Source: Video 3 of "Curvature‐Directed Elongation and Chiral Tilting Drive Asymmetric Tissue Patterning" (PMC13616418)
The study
The authors culture cells on fibronectin-coated PDMS with half-cylinder surfaces (radius of curvature about 150 µm), convex or concave, separated by flat strips about 300 µm wide. They ask how surface curvature and the cells' intrinsic handedness (chirality) affect cell alignment and migration.

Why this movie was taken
It follows the migration of individual cells, to go with phase-contrast films of cell orientation. The cells are C2C12 mouse myoblasts, with no chirality-altering drug mentioned, on a convex surface. Nuclei are stained with Hoechst 33342 (white on black). Small circles mark detected nuclei (the legend calls them yellow; they look reddish in the frames), and coloured lines are the nuclear trajectories. There is one panel, a tall narrow strip; the cylinder's long axis is probably vertical, as in the paper's alignment analysis. Images were taken every 20 min, starting 3 h after seeding; the printed clock reads 19 h in the last frame. No scale bar is visible.

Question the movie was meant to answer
In which directions do cells move on a convex surface, and does this change over time in culture?

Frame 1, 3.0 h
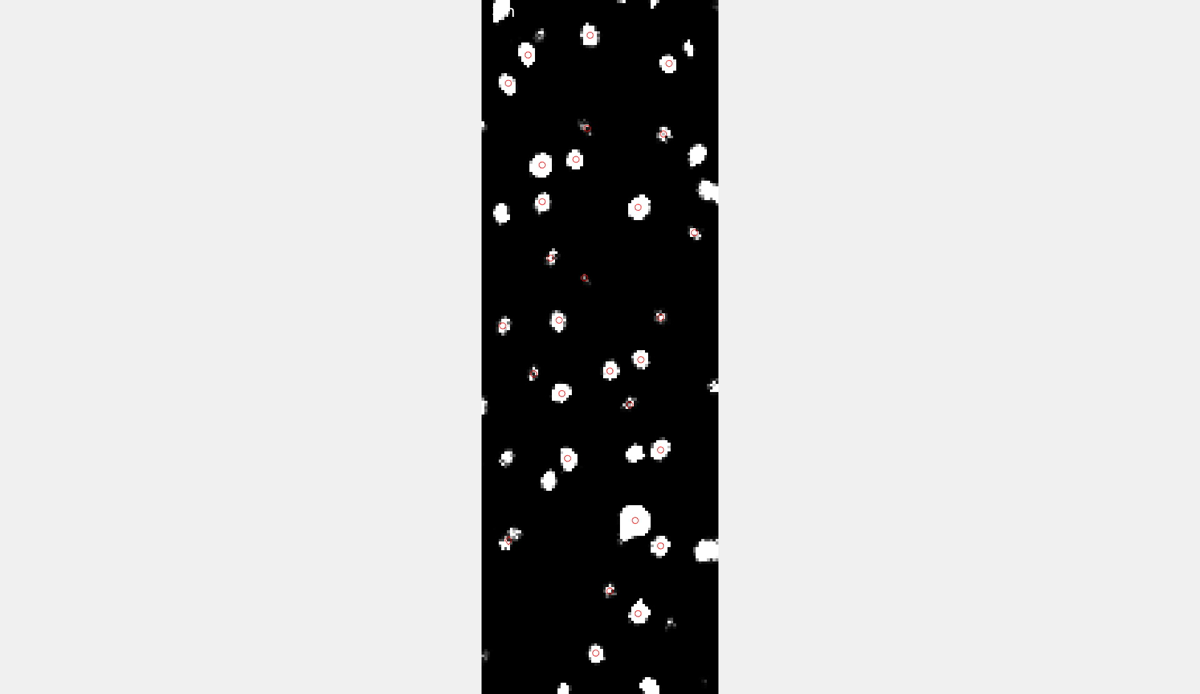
C2C12 myoblasts are migratory muscle precursors that grip fibronectin through integrins, pull with actomyosin stress fibres and push lamellipodia forward, so each Hoechst-stained nucleus stands in for the position of a crawling cell whose body is unseen here. On a convex cylinder, a cell lying across the axis must bend its stress fibres and nucleus over the ridge, whereas one lying along it stays straight. In other work, mesenchymal stromal cells align and migrate along convex cylinders, although some epithelial cells wrap around them instead (reviewed in PMC9355510), and myoblasts also align with their neighbours as they crowd. C2C12 cells carry an intrinsic handedness too, thought to arise from the actin cytoskeleton, which could tilt their paths away from the axis. The movie tests which of these influences steers migration, and whether the balance shifts with time in culture.

At 3 h the cells have settled sparsely, mostly as singles or close pairs with wide bare gaps, so neighbour contact can guide few of them yet. Most nuclei are only slightly oval (about 1.3 times longer than wide), but the oval ones already lie nearer the presumed axis than chance would give, with no clear tilt. Curvature may therefore have begun to orient cells while they were spreading, though only about twenty nuclei are clear enough to judge. The small, faint nuclei may be weakly stained or out of focus on the curved surface. No paths have accumulated, so direction of travel cannot yet be judged.

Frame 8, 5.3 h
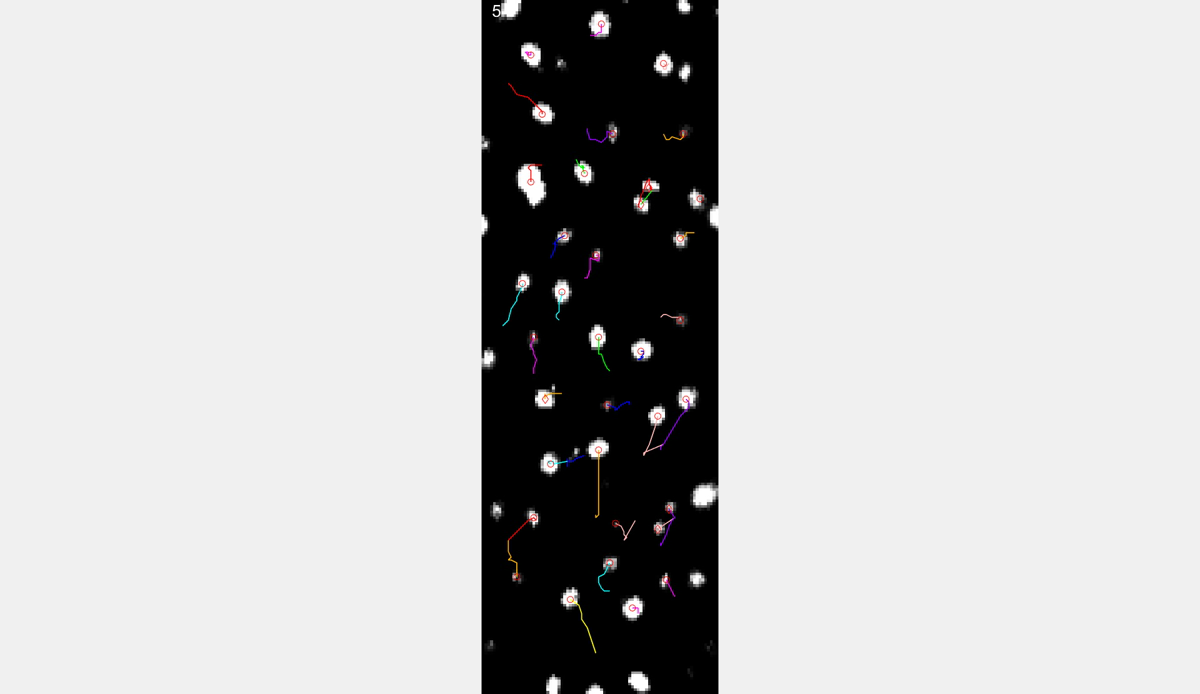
The myoblasts have begun to crawl, each by its own route. The fastest nuclei travel about two to three nuclear diameters in 2.3 h, mostly lengthwise along the presumed cylinder axis but with tilts to either side, while others cross it or barely move. This unequal displacement argues against simple stage drift. A loose axial preference may be emerging, but there is no consistent one-sided tilt to suggest handedness. With gaps still wide, each cell's own polarity, probably biased by the cost of bending its stress fibres, is likely to steer it more than crowding.

Some cells are probably dividing: in two places one bright nucleus is replaced by two smaller, close ones, as expected after mitosis, although a chance encounter is possible. The very large bright object vanishes early, perhaps a loosely attached clump. The longest straight axial path is a tracking jump: that nucleus actually came sideways, away from its close neighbour.

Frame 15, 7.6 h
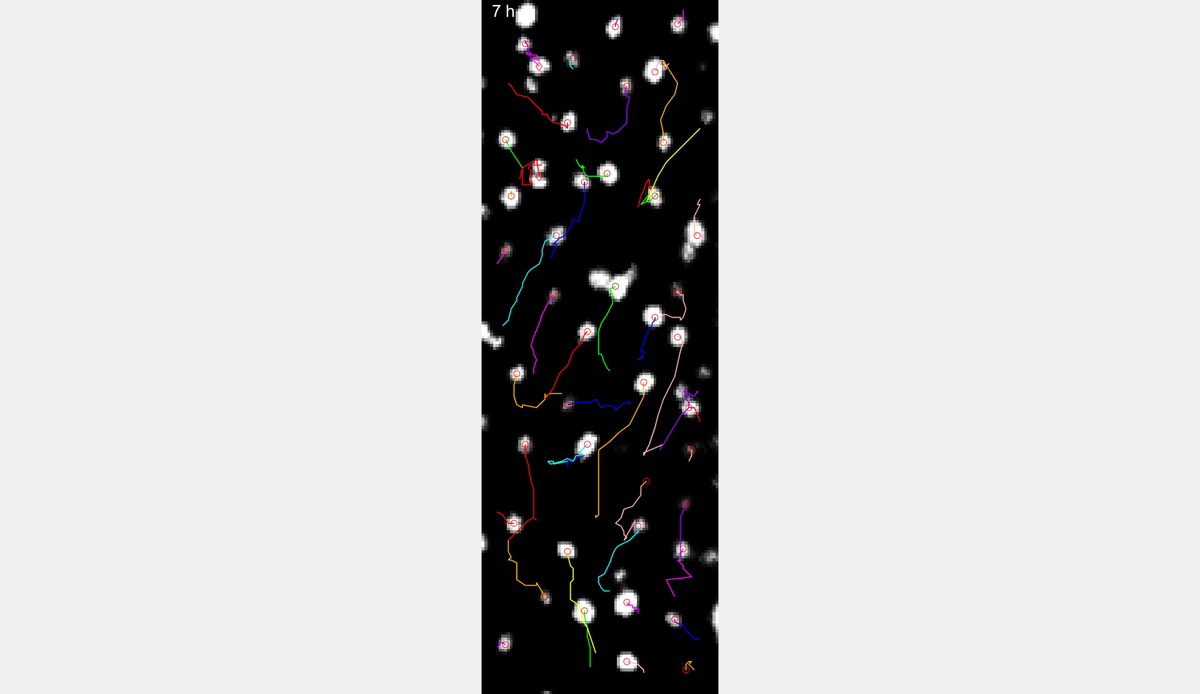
The myoblasts now crawl about a quarter faster per step while staying as directional as before, and a one-sided bias is beginning to appear. Many nuclei have kept moving the same way, leaving paths that run mostly along the presumed axis but lean to the same side, by roughly 17° on average, where earlier steps showed almost no tilt. About three quarters of the moves head toward the top. Some paths lean the opposite way and a few nuclei still cross the axis or stay almost in place, so the bias is loose. A lean shared by cells with few contacts would fit intrinsic actin handedness added to curvature guidance, but slight misalignment of the cylinder or a shared drift could also contribute.

Drift cannot explain everything: one nucleus, probably in a dividing cell, gives two that separate along opposite diagonals, and near the top another nucleus moves along the axis against the main flow. The large bright clump resolves into at least three nuclei that disperse, so its cells had probably crowded together, perhaps with a division. Elsewhere, converging nuclei touch. That is an encounter, not evidence of myoblast fusion.

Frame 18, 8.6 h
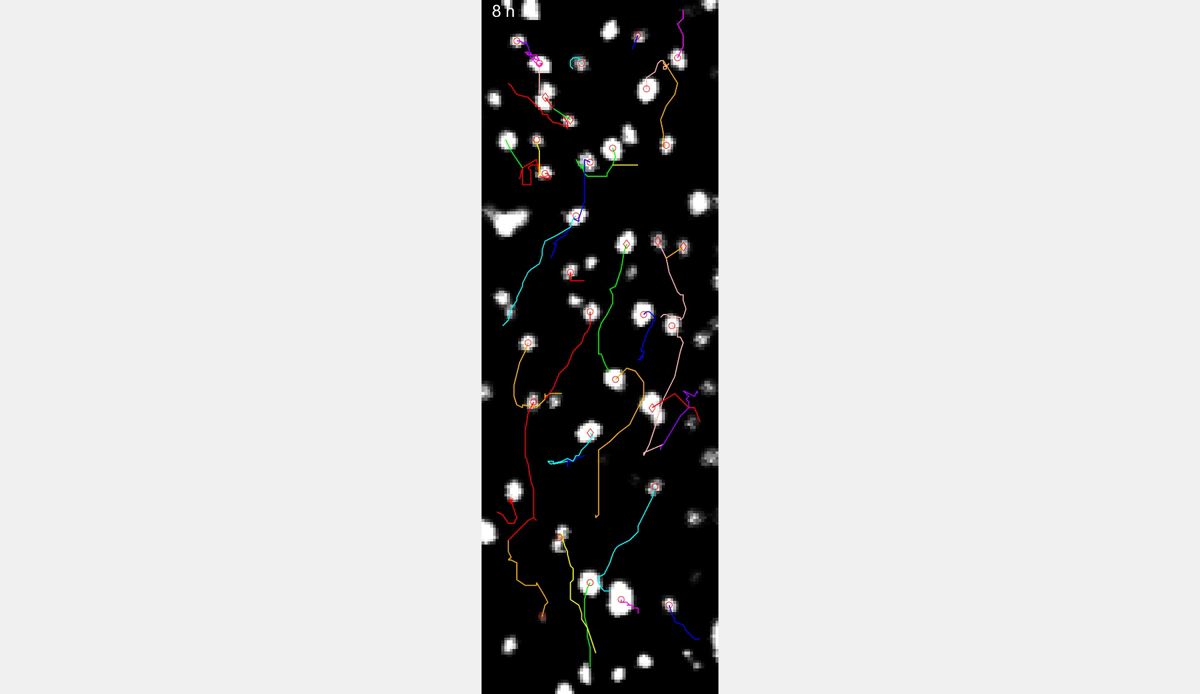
The myoblasts keep exploring along the presumed axis, but the shared lean is not tightening. The central nucleus that left the clump, and two farther along the strip, continue axially with the same tilt, while several neighbours turn toward the opposite side. One of these swings around and doubles back slightly, so polarity is still being re-set cell by cell. Such divergent turns weaken drift as the sole explanation and show that any handed bias is easily overridden. Contact through protrusions may redirect some cells, but their bodies are unseen.

Several nuclei are probably completing mitosis. The clearest is an isolated one in the lower strip: it condensed into a bright bar broad across the axis, then parted along the axis into two small bodies that stay close, as expected for a chromosome plate splitting into sisters. A former clump member and one farther up each also give a compact pair that moves apart, though faint neighbours make these less certain. The forked track on two faint nuclei is not a division, because the second nucleus was already nearby. On one flank, cells approaching from opposite directions along the axis form a new cluster. Some paths vanish because tracking lost them, even though their nuclei persist.

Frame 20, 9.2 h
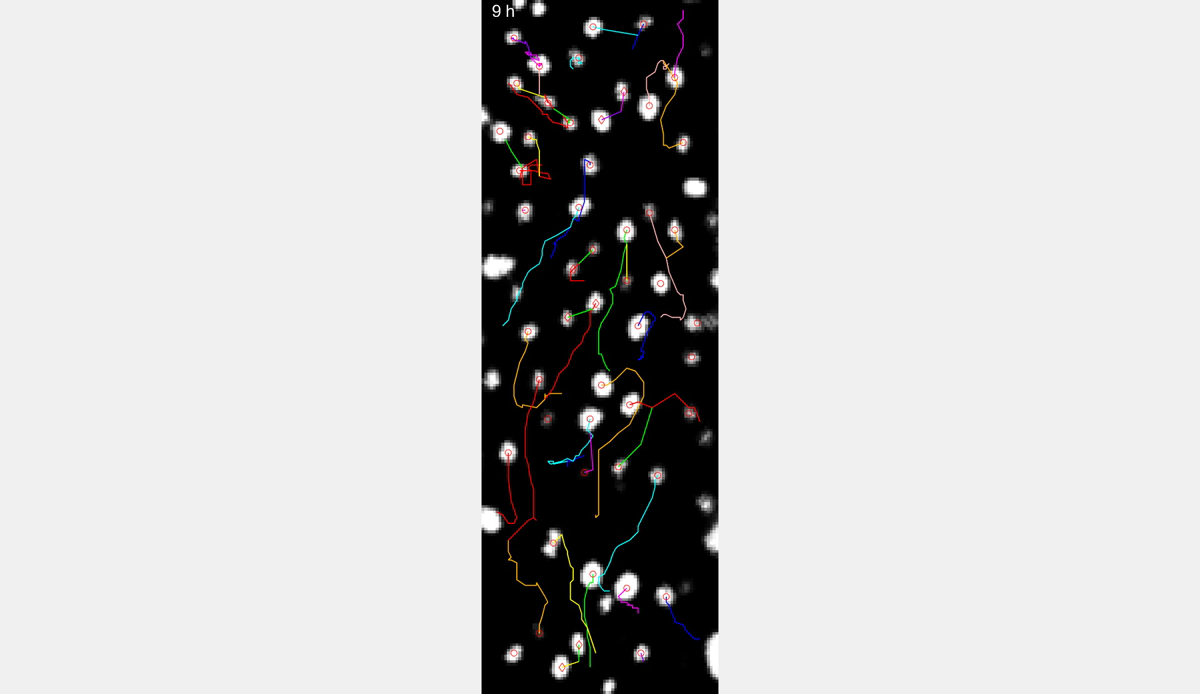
The myoblasts are still moving mostly along the presumed axis, but in both directions. One right-flank nucleus covers about two nuclear diameters in 40 min, and it and a neighbour drift against the earlier shared lean. Near the top, two adjacent nuclei travel opposite to the mid-strip flow, while others step sideways. Curvature is probably constraining the axis of movement rather than its direction, with handedness still weak at the single-cell level.

Contacts remain short-lived. The new flank cluster has already loosened, with a faint nucleus separating axially from a brighter one. In mid-strip, two touching nuclei part along the axis, one heading against the flow; their unequal size and the converging earlier paths suggest a passing encounter rather than mitosis. Contact inhibition of locomotion could drive such separations, but protrusions are unseen.

Several new forked tracks join nuclei that were already separate, so they are linking errors, not divisions.

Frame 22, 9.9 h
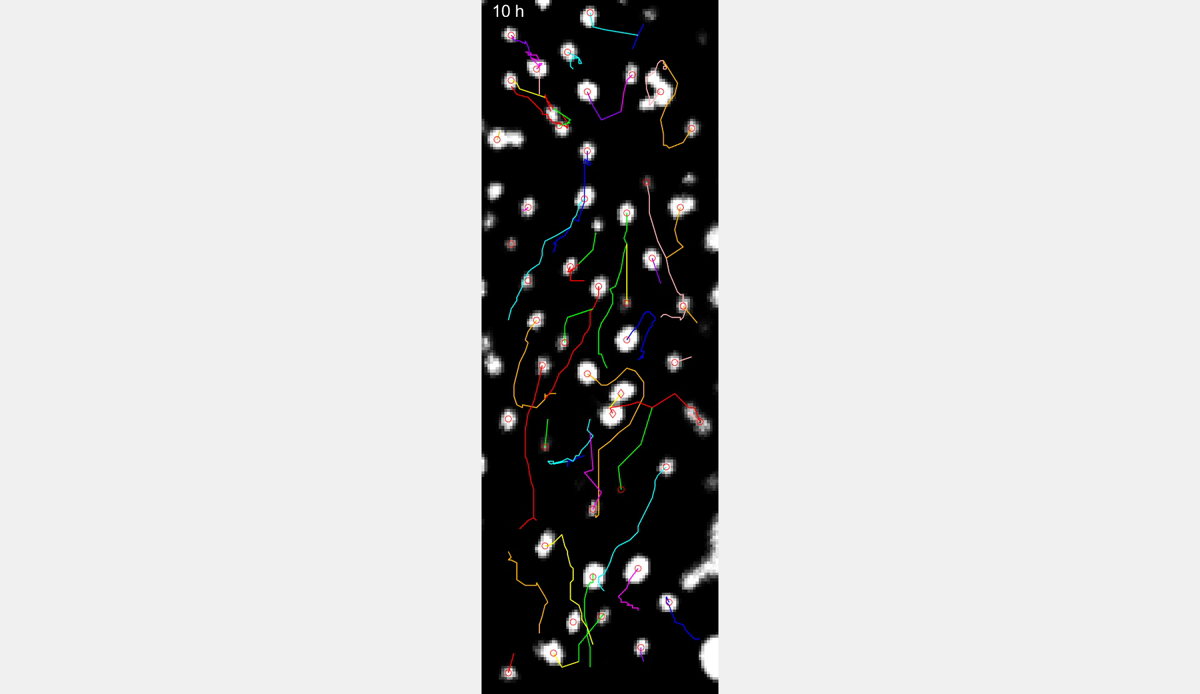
The myoblasts are still migrating mainly along the presumed axis, in opposing directions. Several bright mid-strip nuclei advance about one diameter toward the top, while fainter neighbours move the opposite way. This supports a shared axis without a shared direction, and makes uniform drift a poor explanation.

One cell probably completed mitosis. On the right flank, an intensely bright nucleus, broad across the axis, gave way within 20 min to two much smaller bodies separated along the axis, as if a condensed chromosome plate had split. In other cells, spindles often follow the mother's interphase long axis (PMC7521479), so curvature-guided elongation could also orient division, though single cases cannot show it. The left flank offers a look-alike that is probably an encounter: a nucleus that had been climbing toward a bright neighbour merged with it into one broad body, and the two then parted diagonally.

Encounters continue. Two large mid-strip nuclei approached across the axis, touched side by side, then rearranged into a more axial pair, perhaps as their bodies aligned. Their forked track is a linking error, and nuclear contact alone does not indicate fusion.

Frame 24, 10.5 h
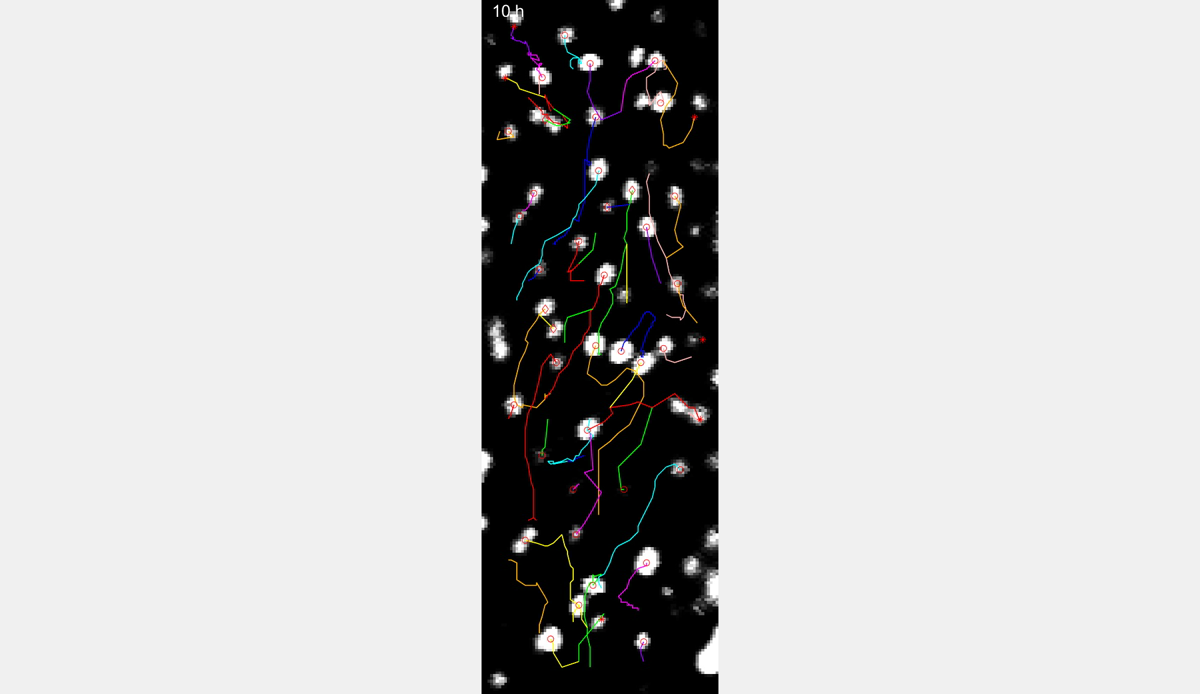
The tendency of myoblasts to head toward the top, present loosely since early culture, now peaks in the upper and middle strip, where about nine in ten moves go that way along the presumed axis. At least six bright nuclei advance about one diameter in 40 min, keeping their spacing, like a loose stream. A little below mid-strip a nucleus goes the opposite way, and near the foot some step sideways or back, so rigid drift does not explain it alone, although a small shared drift could add to it. Shared polarity or coincidence could also contribute.

The touching mid-strip pair has parted without fusing. Its members moved apart diagonally, along the earlier shared lean, to about four diameters. Contact inhibition of locomotion could reverse their polarity this way. The upper one then joined a cross-axis row of nuclei, so contact quickly re-formed elsewhere.

Left of centre, two nuclei met, overlapped as one broad bright body and separated axially within 40 min. Such an encounter mimics mitosis, so a split counts as a division only when one isolated nucleus can be followed into it. Near the foot, a bright nucleus now looks two-lobed, possibly a recent division.

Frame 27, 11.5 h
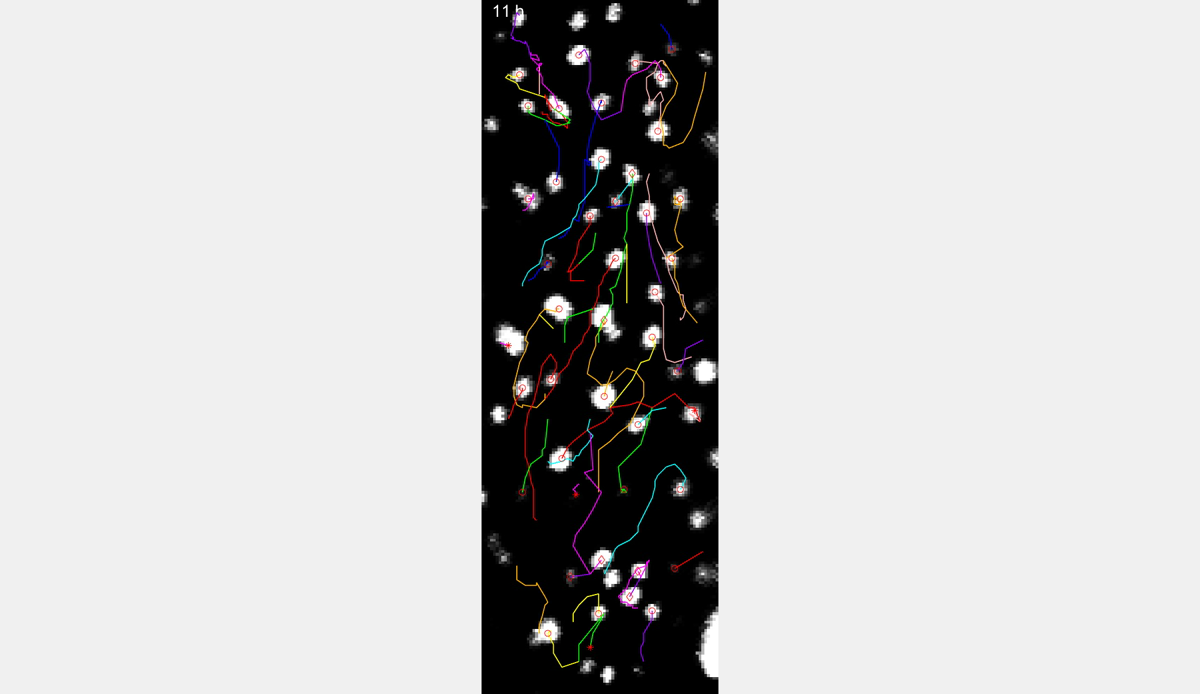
The cross-axis row of myoblasts has broken up along the presumed axis. Two members and the nucleus at its right end advanced toward the top, while the fourth reversed and moved about two diameters toward the foot. The pair that parted earlier is still diverging along the shared lean, so their separation outlasted contact. Contact inhibition may have reset polarity, with curvature probably limiting the escape route.

The loose upward stream continues more slowly, under about one diameter in an hour for most nuclei, and in the lower half most moves now go toward the foot. Near the top, one cell runs about three diameters against the stream, again showing a common axis without a common direction.

Near the foot, a large bright nucleus gave way within 20 min to two smaller ones, aligned mainly along the axis. It had stood apart beforehand, with a steady size, which makes mitosis likely. Nearby, a two-lobed body may also have divided, though crowding obscures its origin.

Left of centre, the axially separated nuclei have overlapped again for about 40 min; this is renewed contact or stacking, not evidence of fusion.

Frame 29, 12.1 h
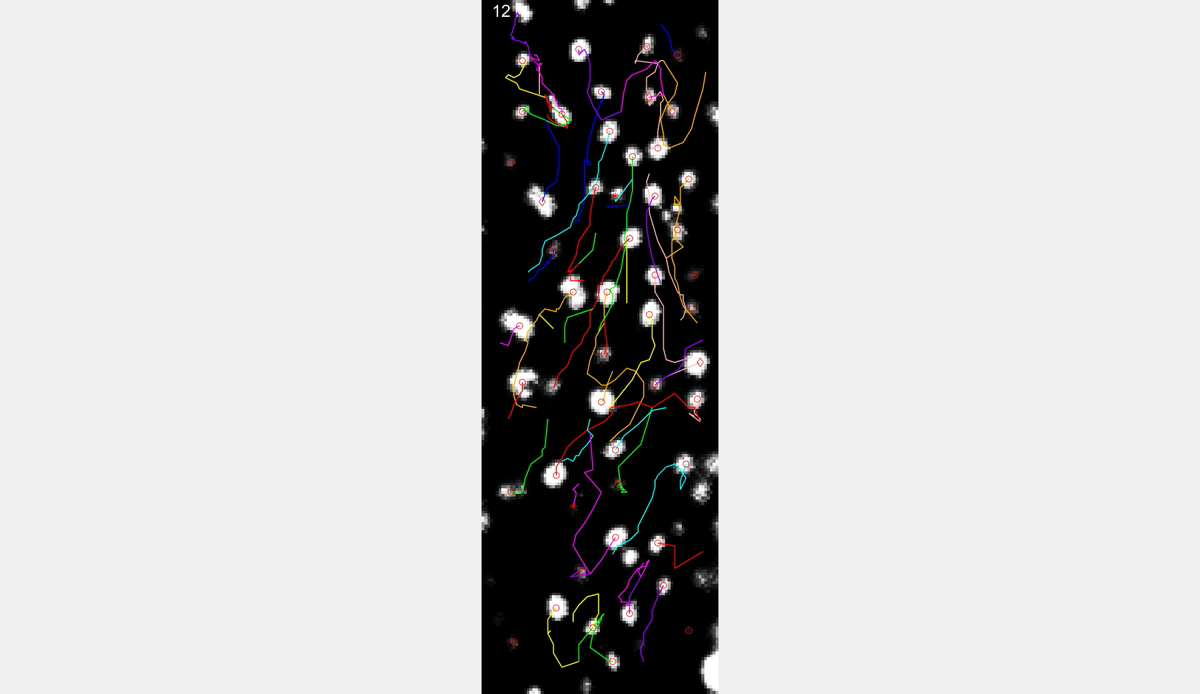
The myoblasts in the upper and middle strip keep streaming toward the top, with at least eight nuclei advancing about one diameter in 40 min, so the shared polarity has outlasted a passing coincidence. The stream has a boundary: just below mid-strip, three nuclei drift toward the foot, two of them along the earlier shared lean, while most near the foot climb. This split points to local patches of polarity on one common axis, perhaps coordinated by contacts, rather than a curvature-set direction.

Encounters still make and break. In mid-strip, a bright nucleus and the fainter one overlapping it parted along the axis, while on the left flank two nuclei met across it and now overlap as one lobed body. Another pair formed on the upper left, where the cell that had been running toward the foot met a fainter neighbour: it first touched it side by side and now overlaps it obliquely, without having turned back.

Near the foot, one close pair travels together while two adjacent nuclei separate axially, to about three diameters. Sister cells could do either, so motion alone cannot confirm the earlier mitosis calls.

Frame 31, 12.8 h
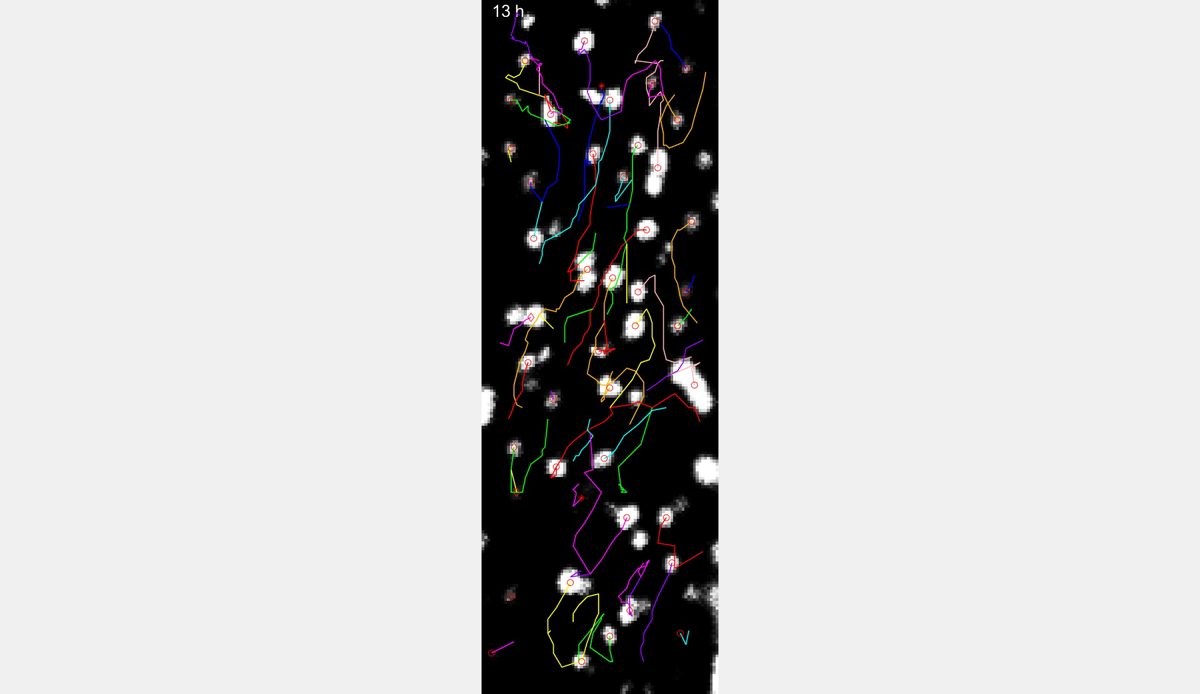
A few myoblasts are now reversing within the stream, although about 70% of moves still head toward the top. Below its former edge, five nuclei climb about one diameter together, while two right-of-centre mid-strip nuclei that had been climbing turn back toward the foot. Both groups move along the earlier shared lean, in opposite senses, so drift cannot produce it. Handed polarity tilting a curvature-set axis could, as could a slightly misaligned cylinder.

Contacts are probably re-setting polarity in places, but not everywhere. Near the top, a climbing nucleus catches a slower one and lies across the axis beside it; to its right, a climbing nucleus and a descending one meet and stack axially. On the upper left, the running cell leaves its overlap and continues toward the foot, ending nearly three diameters from the neighbour, so this contact did not turn it. Near the foot, two nuclei pass each other in opposite directions.

On the right flank, at least two nuclei, perhaps joined by a third from below, form one very bright axial body. Stacked or rounded cells could explain this; it does not show fusion.

